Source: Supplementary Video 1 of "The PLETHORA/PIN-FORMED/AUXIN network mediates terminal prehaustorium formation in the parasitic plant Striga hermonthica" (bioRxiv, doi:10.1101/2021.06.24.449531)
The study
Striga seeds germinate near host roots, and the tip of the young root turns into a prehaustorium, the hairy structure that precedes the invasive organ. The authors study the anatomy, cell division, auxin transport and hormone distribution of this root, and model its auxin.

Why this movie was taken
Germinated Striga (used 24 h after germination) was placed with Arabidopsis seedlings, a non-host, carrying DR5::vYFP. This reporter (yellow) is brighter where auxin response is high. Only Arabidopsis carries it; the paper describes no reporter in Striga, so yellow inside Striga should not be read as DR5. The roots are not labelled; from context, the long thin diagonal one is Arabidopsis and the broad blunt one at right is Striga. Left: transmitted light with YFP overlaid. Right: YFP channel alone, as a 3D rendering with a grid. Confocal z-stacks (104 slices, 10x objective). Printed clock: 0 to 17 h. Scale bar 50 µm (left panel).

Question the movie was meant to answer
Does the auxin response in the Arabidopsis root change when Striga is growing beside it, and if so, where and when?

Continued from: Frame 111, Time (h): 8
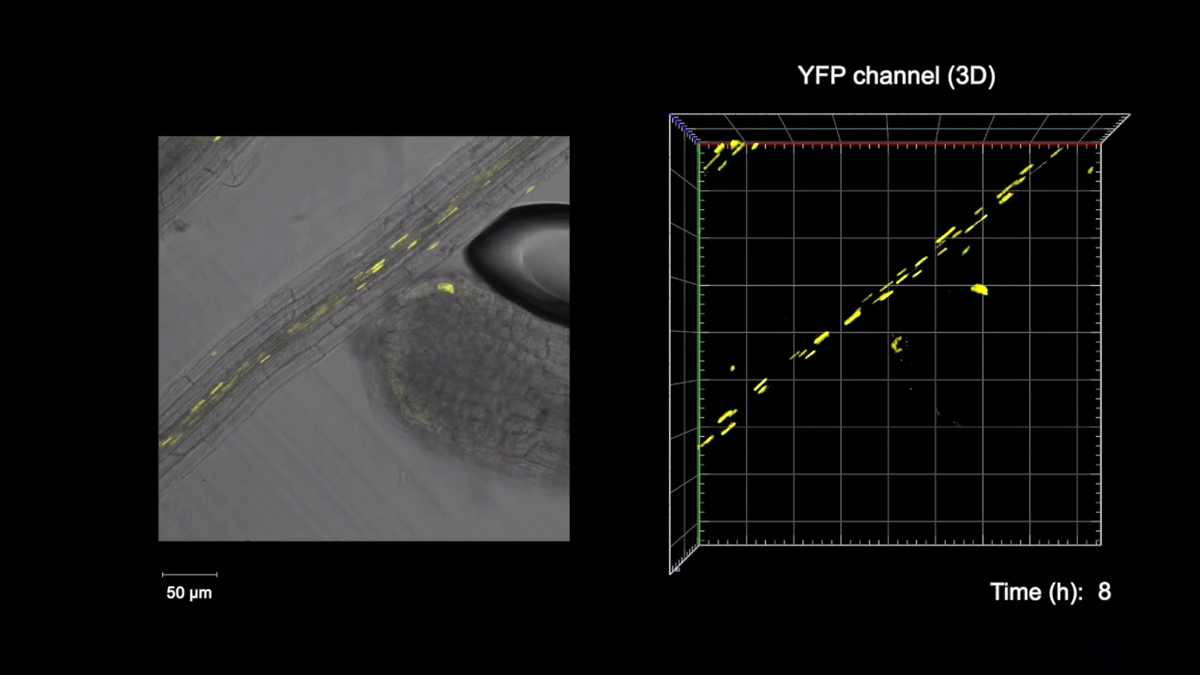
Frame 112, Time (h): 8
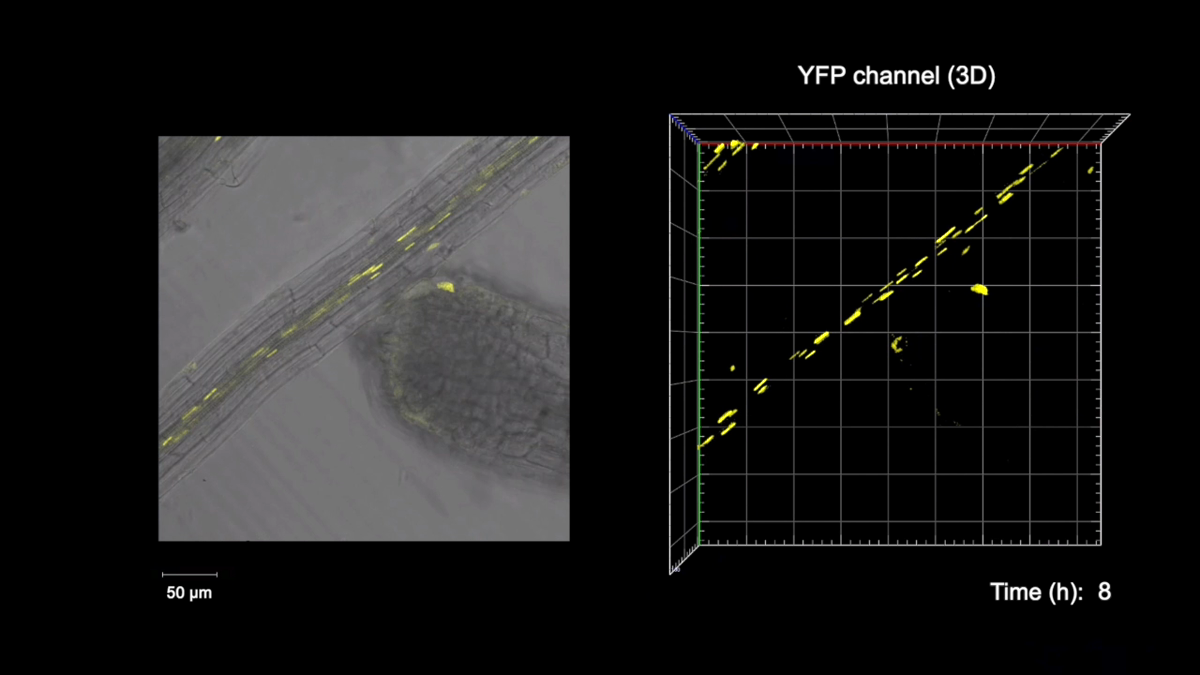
Arabidopsis keeps its auxin response confined mostly to the stele, and the idea of moving nuclei gains support. The YFP rendering stays the same, but in the overlay the isolated DR5-positive spot on the side away from Striga now lies about 20 µm farther along the root, matching the jump already seen in the rendering. The bright patch on Striga stays in place, so whole-sample drift cannot explain this. The overlay therefore seems to lag behind the rendering, and some mismatches I earlier blamed on depth were probably differences in timing.

The pair of patches opposite Striga and the short group on its facing side persist without clear strengthening, and outer cells next to the parasite remain silent.

Air has left the space between the roots, so liquid could now carry diffusible signals along more of Striga's flank, though no response is visible yet. Striga's newly exposed flank shows ordered cell files behind the blunt tip and no clear haustorial hairs. Its tip still meets the Arabidopsis surface in projection, with contact in depth unproven.

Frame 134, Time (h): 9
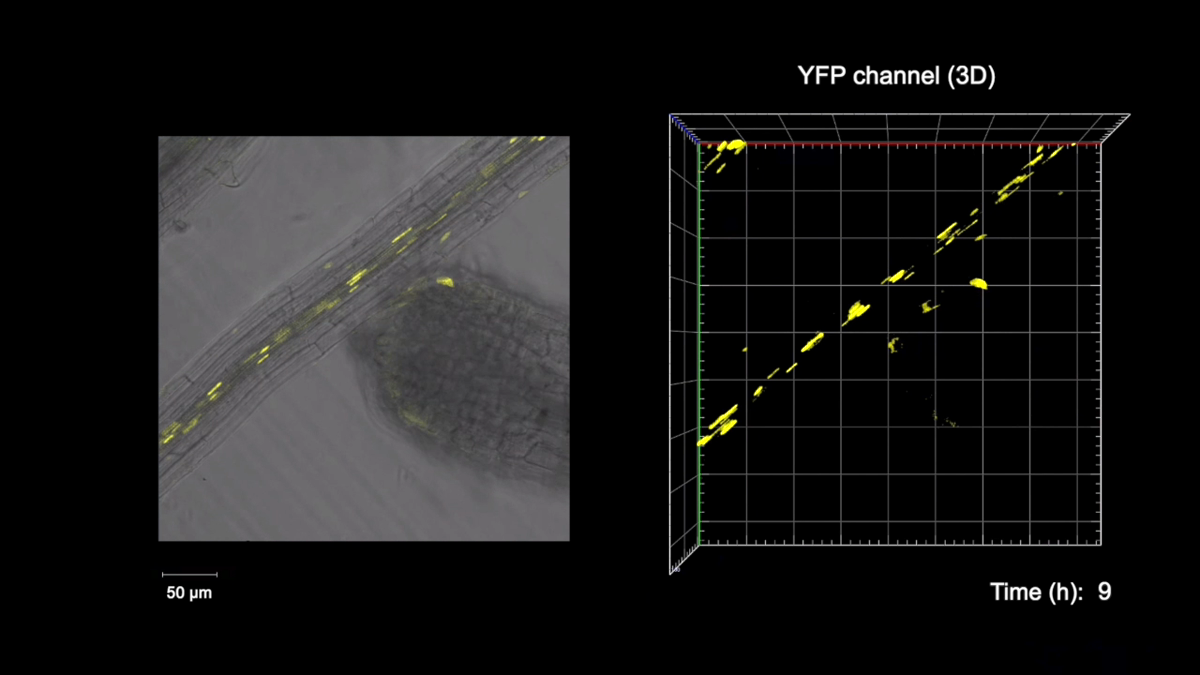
Arabidopsis now draws its DR5-positive bodies into clusters next to the Striga tip, while auxin response becomes more detectable along the whole segment. In the YFP rendering, separate bodies gather into a compact cluster that thickens steadily towards 9 h, and a second cluster forms beside it. ARF-driven output has possibly risen, but not locally: over this interval the YFP-positive area of the stele grows by about a tenth opposite Striga and by nearly a third elsewhere, chiefly at the far end. Nuclei gathering at similar levels therefore best explain the clumping, with a general rise or better optical access behind the overall gain. Striga's reporter-free flank patch stays constant, so display scaling alone cannot explain it. The overlay does not yet clearly match this cluster.

Small bodies on both flanks keep sliding along the axis, one by about 30 µm, which supports moving nuclei.

Striga gains a faint patch on its Arabidopsis-facing surface. Without a reporter, this is probably autofluorescence, perhaps from wall phenolics or shed cap cells. Its tip creeps only about 4 µm forward and its upper flank 5–6 µm outward, without clear haustorial hairs.

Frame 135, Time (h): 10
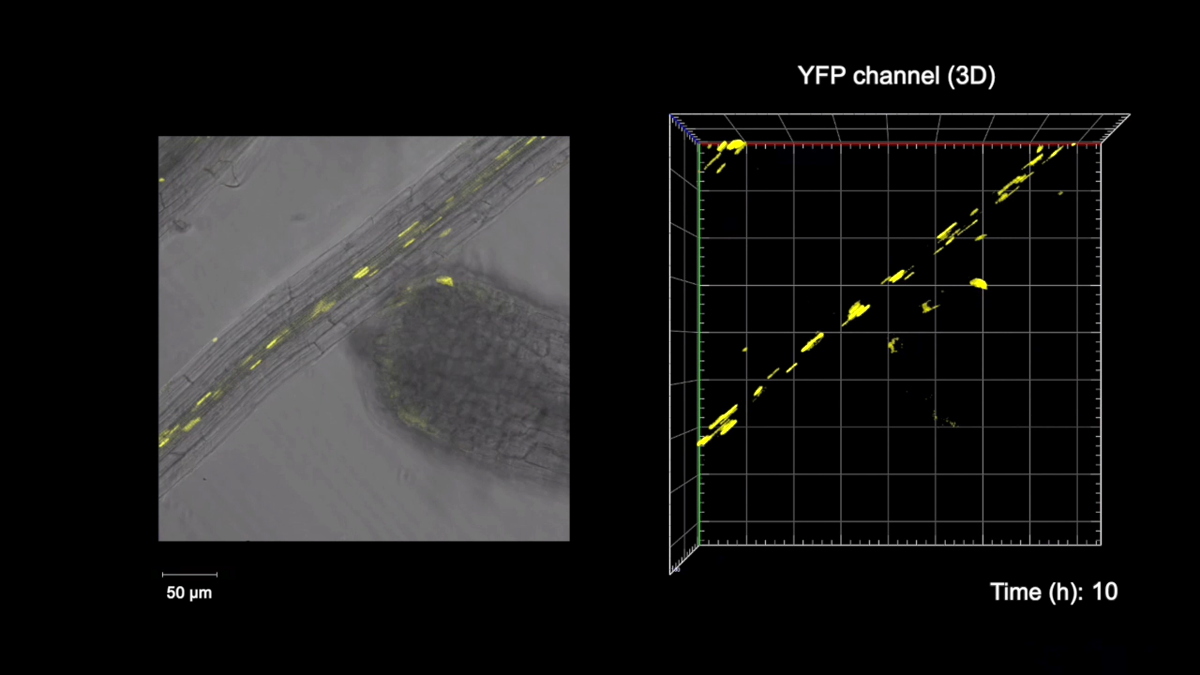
Arabidopsis keeps the clustered auxin response next to the Striga tip, and the overlay now supports it. The YFP rendering is unchanged, but the DR5-positive groups in the overlay have moved into nearly the same positions, as expected if the overlay lags. The group nearest the tip still looks broad and diffuse, while its neighbour has become compact and bright. Its nuclei may be overlapping or out of focus, so my suggested rise in ARF-driven output remains tentative. Similar patches persist far from Striga.

Some DR5-positive bodies appear displaced by about 5–12 µm in opposite directions along the stele, while nearby cell walls stay fixed. This again favours nuclei moving within cells over tissue drift.

The spot I placed merely beside the file now lies at the root's outer edge, away from Striga. It may be an epidermal nucleus or a surface particle, and gives no evidence of a parasite-directed response.

Striga shows no clear advance or haustorial hairs.

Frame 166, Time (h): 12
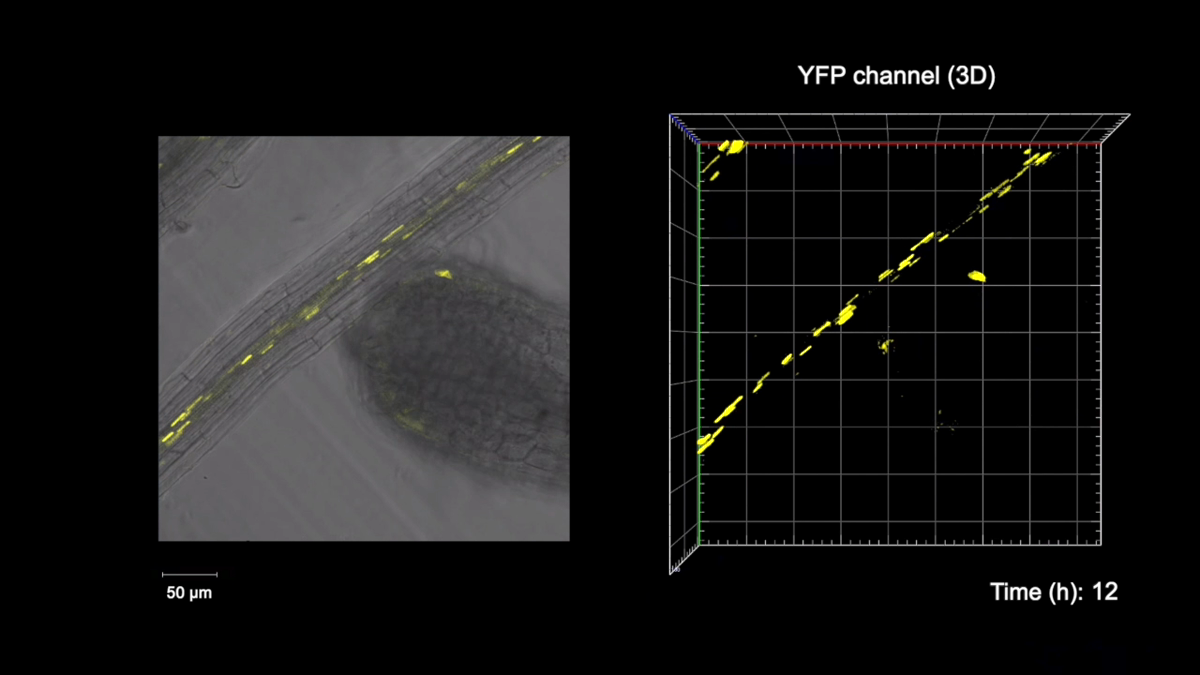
Arabidopsis loses its one candidate response outside the stele. The DR5-positive group on the Striga-facing flank, in view since about 5 h, fades between 10 and 11.5 h, as do the faint spots on both flanks farther along, so these cells did not sustain a response toward the parasite.

Within the stele, the cluster next to Striga's tip still looks like moving nuclei. In the YFP rendering it spreads into slimmer bodies soon after 10 h, regathers around 11 h and is compact at 12 h, while bodies elsewhere also separate and regroup. The YFP-positive area opposite Striga nevertheless grows by about 30%, against about 5% elsewhere. This could be a modest local rise in ARF-driven output, or bodies arriving from neighbouring stretches. Outer cells facing Striga remain silent.

Striga's tip creeps forward about 6 µm and its flank patch moves outward by 8–9 µm; the adjacent Arabidopsis stele shifts away by several micrometres, while the corner root barely moves. Striga may be pressing on the root as its tip swells, though local settling could do the same. One faint patch on its facing surface fades while another persists, unlike a sustained response. A blurred fringe along its upper flank could be early haustorial hairs, but no individual hair is clear.

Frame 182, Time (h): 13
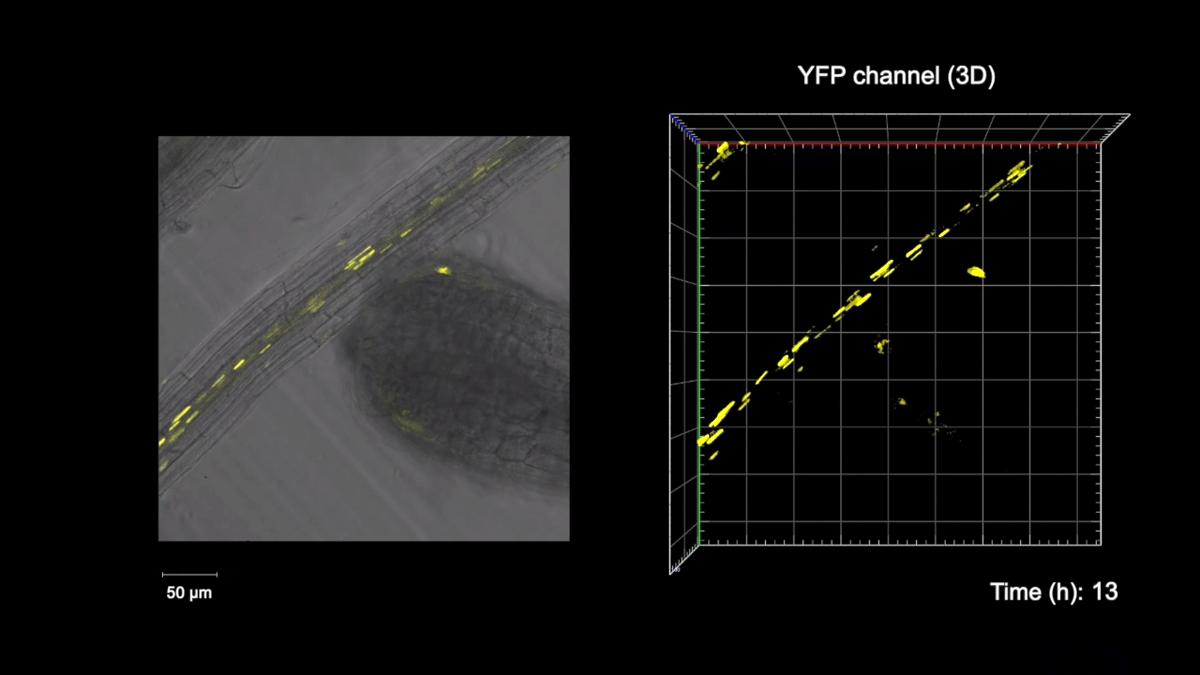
Arabidopsis keeps its stele auxin response without a clear net gain, and DR5-positive bodies are again changing places. In the YFP rendering, a group beside Striga's upper shoulder moves along the file over roughly 30–45 µm and becomes a thick bundle by about 13 h. Meanwhile the compact cluster nearer the tip edges the opposite way and loosens. The overlay shows a similar bundle forming. Because the groups approach each other while Striga's flank patch hardly moves, tissue drift cannot explain this. Nuclei travelling within neighbouring elongated cells fits better, although cells switching on in sequence remains possible. Brightness gained in one group while the other thins looks like redistribution, not increased ARF-driven output.

Faint spots flank the file on both sides. A new one appears at about 12 h on the Striga-facing flank and stays, but it lies roughly 70 µm past the parasite's tip, so the response is still not directed toward the contact. The corner root dims.

Striga's tip creeps about 4 µm forward. A rounded, out-of-focus outline on its upper flank is now easier to see, possibly an early haustorial hair, but it could be liquid or loosened cap cells. Its apex patch persists, probably as autofluorescence.

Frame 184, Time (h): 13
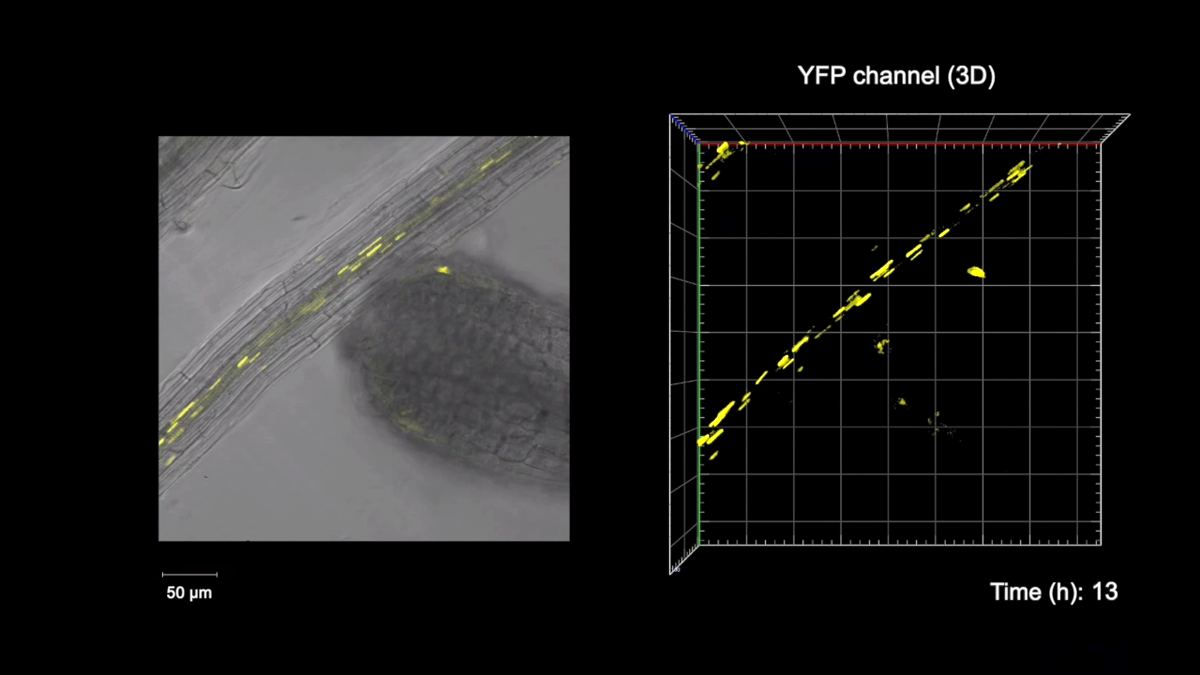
Arabidopsis keeps a steady auxin response in its stele, while the DR5-positive bodies redistribute once more. In the overlay, the thick bundle beside Striga's upper shoulder loosens into slimmer, staggered bodies, some moving roughly 10 µm one way along the axis while others trail the opposite way. Nearby cross-walls and Striga's flank patch stay fixed, so nuclei sliding within neighbouring elongated cells remain the best explanation. The bundle's brief thickness therefore probably reflected overlapping nuclei rather than extra ARF-driven output.

The faint spot near the outer edge, on the side away from Striga, also appears to shift about 20–25 µm along the root, which favours a mobile epidermal nucleus over a stuck surface particle. The YFP rendering still shows the bundle intact, so my earlier idea of a simple overlay lag does not hold throughout.

Outer cells facing Striga remain silent. Striga's tip does not advance, and the rounded outline on its upper flank stays blurred, without a distinct haustorial hair.

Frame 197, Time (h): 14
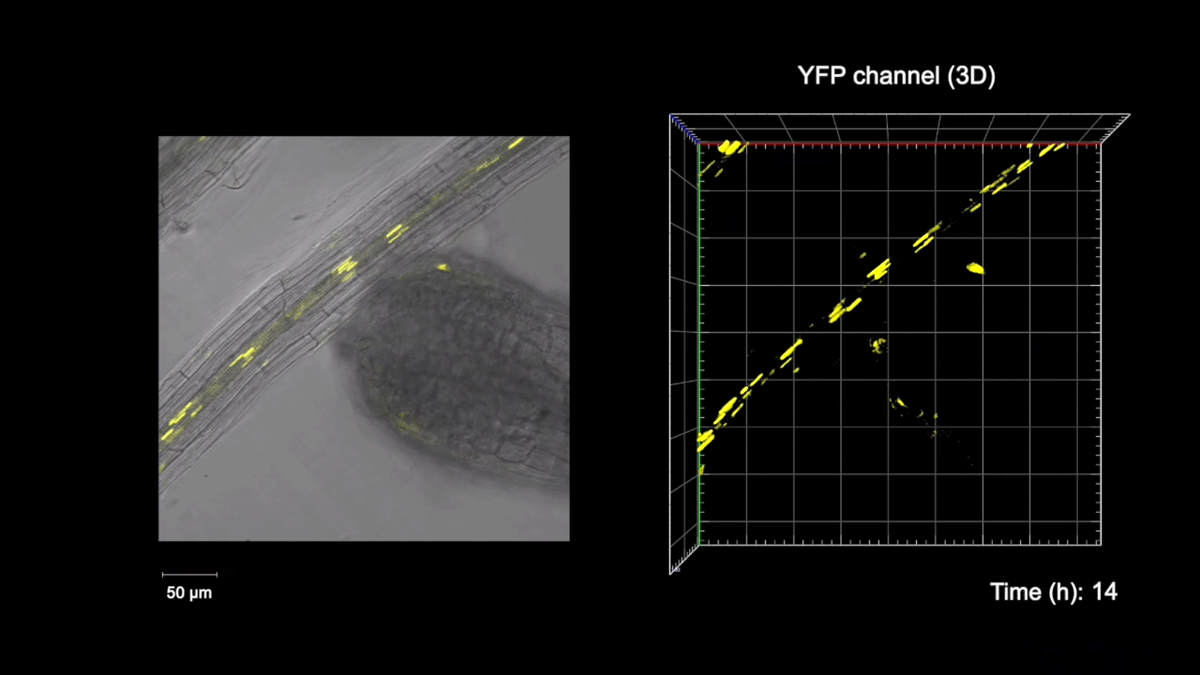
Arabidopsis keeps its auxin response mainly in the stele, where DR5-positive bodies regroup and become slightly more detectable, mostly away from Striga. In the YFP rendering, the bundle beside Striga's upper shoulder stretches into a long streak, then gathers again near its starting place within the hour. Farther along, two separate bodies converge into a compact set. The reversal fits nuclei shuttling within neighbouring cells better than cells switching on in sequence, although individual nuclei cannot be followed. The YFP-positive area stays within a few per cent opposite Striga but grows by 15–20% elsewhere. By 14 h, similar sets lie roughly 50–65 µm apart, including away from the parasite, so clustering itself is not a sign of a Striga-induced response. The small spot on the facing flank past the tip persists, while outer Arabidopsis cells beside the parasite show no clear YFP.

Striga's reporter-free signal flares briefly on its tip margin away from Arabidopsis, then fades to thin arcs, probably autofluorescence from loose cap cells or walls. The persistent patch I placed on its facing surface lies nearer the apex. The tip and upper flank creep outward by about 3–4 µm, without clear haustorial hairs.

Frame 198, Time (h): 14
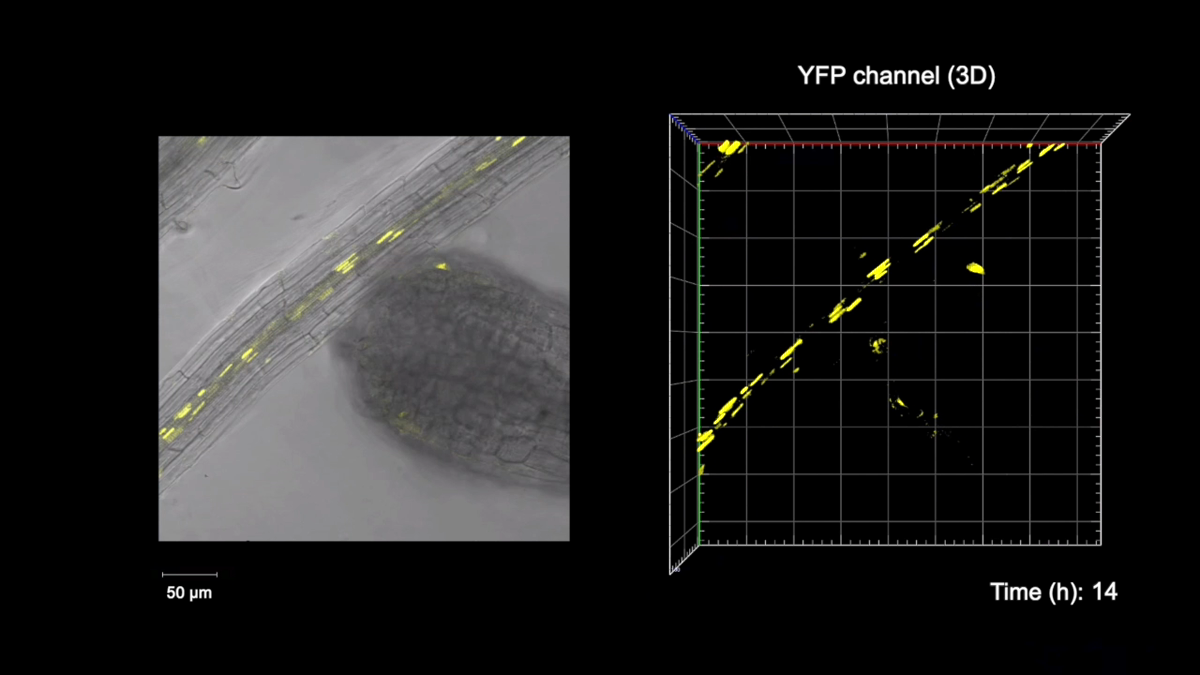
Arabidopsis keeps the same level and pattern of auxin response, with its DR5-positive bodies only spreading out within the stele. The YFP rendering is unchanged. In the overlay, a compact set farther along the root, past Striga's tip, separates, with one body now lying roughly 20 µm away along the file. The pair beside Striga's upper shoulder slides about 10 µm in the same direction, while the brighter cluster between them stays put, as does Striga's flank patch. This uneven movement still favours nuclei travelling within separate cells.

A dim, blurred patch appears in the stele close to Striga's tip. A bright group already occupies about that position in the rendering, so these are probably out-of-focus nuclei, not newly induced cells. The weak spot on the Striga-facing flank persists without strengthening, and faint spots on the opposite flank shift or fade, so no parasite-directed response emerges.

Striga's tip neither advances nor shows distinct haustorial hairs.

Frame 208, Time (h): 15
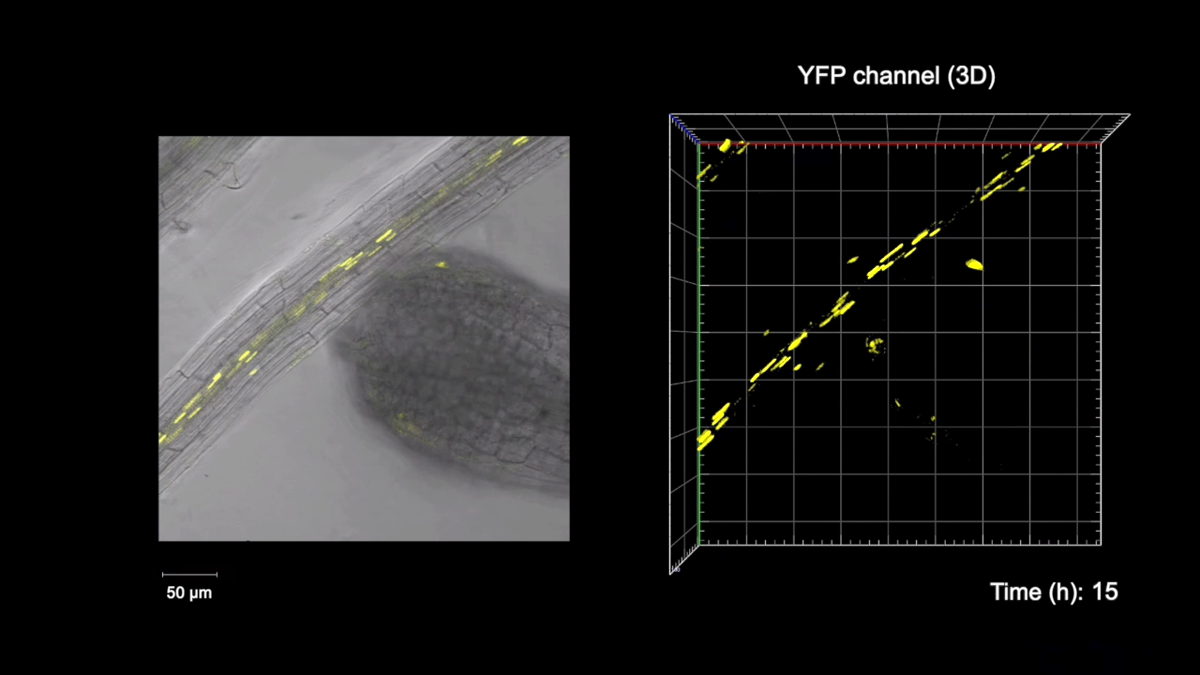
Arabidopsis maintains its stele auxin response, and its DR5-positive bodies spread out and regroup without a sustained gain. The compact cluster beside Striga's upper shoulder loosens, tightens, then stretches into slender, staggered bodies that nearly join the next set. Past the parasite's tip, bodies draw apart and leave a gap of a few tens of micrometres in a previously well-filled stretch. Striga's flank patch shifts only slightly, so nuclei moving independently within neighbouring cells still fit best.

Outside the stele, cells on both flanks strengthen. A spot on the side away from Striga, across the root from the parasite, about doubles in size, and the spot on the facing flank some 70 µm past the tip, present since about 12 h, also grows. By 15 h a further weak spot appears in the facing outer layers, roughly 50 µm from the parasite's tip. Cells beside the stele may be activating DR5, or nuclei may be entering the detected volume, but growth on both flanks argues against a response directed at Striga.

Striga's apex patch persists while its margin signal fades, probably autofluorescence. Its tip creeps about 3 µm, and no distinct haustorial hairs are visible.

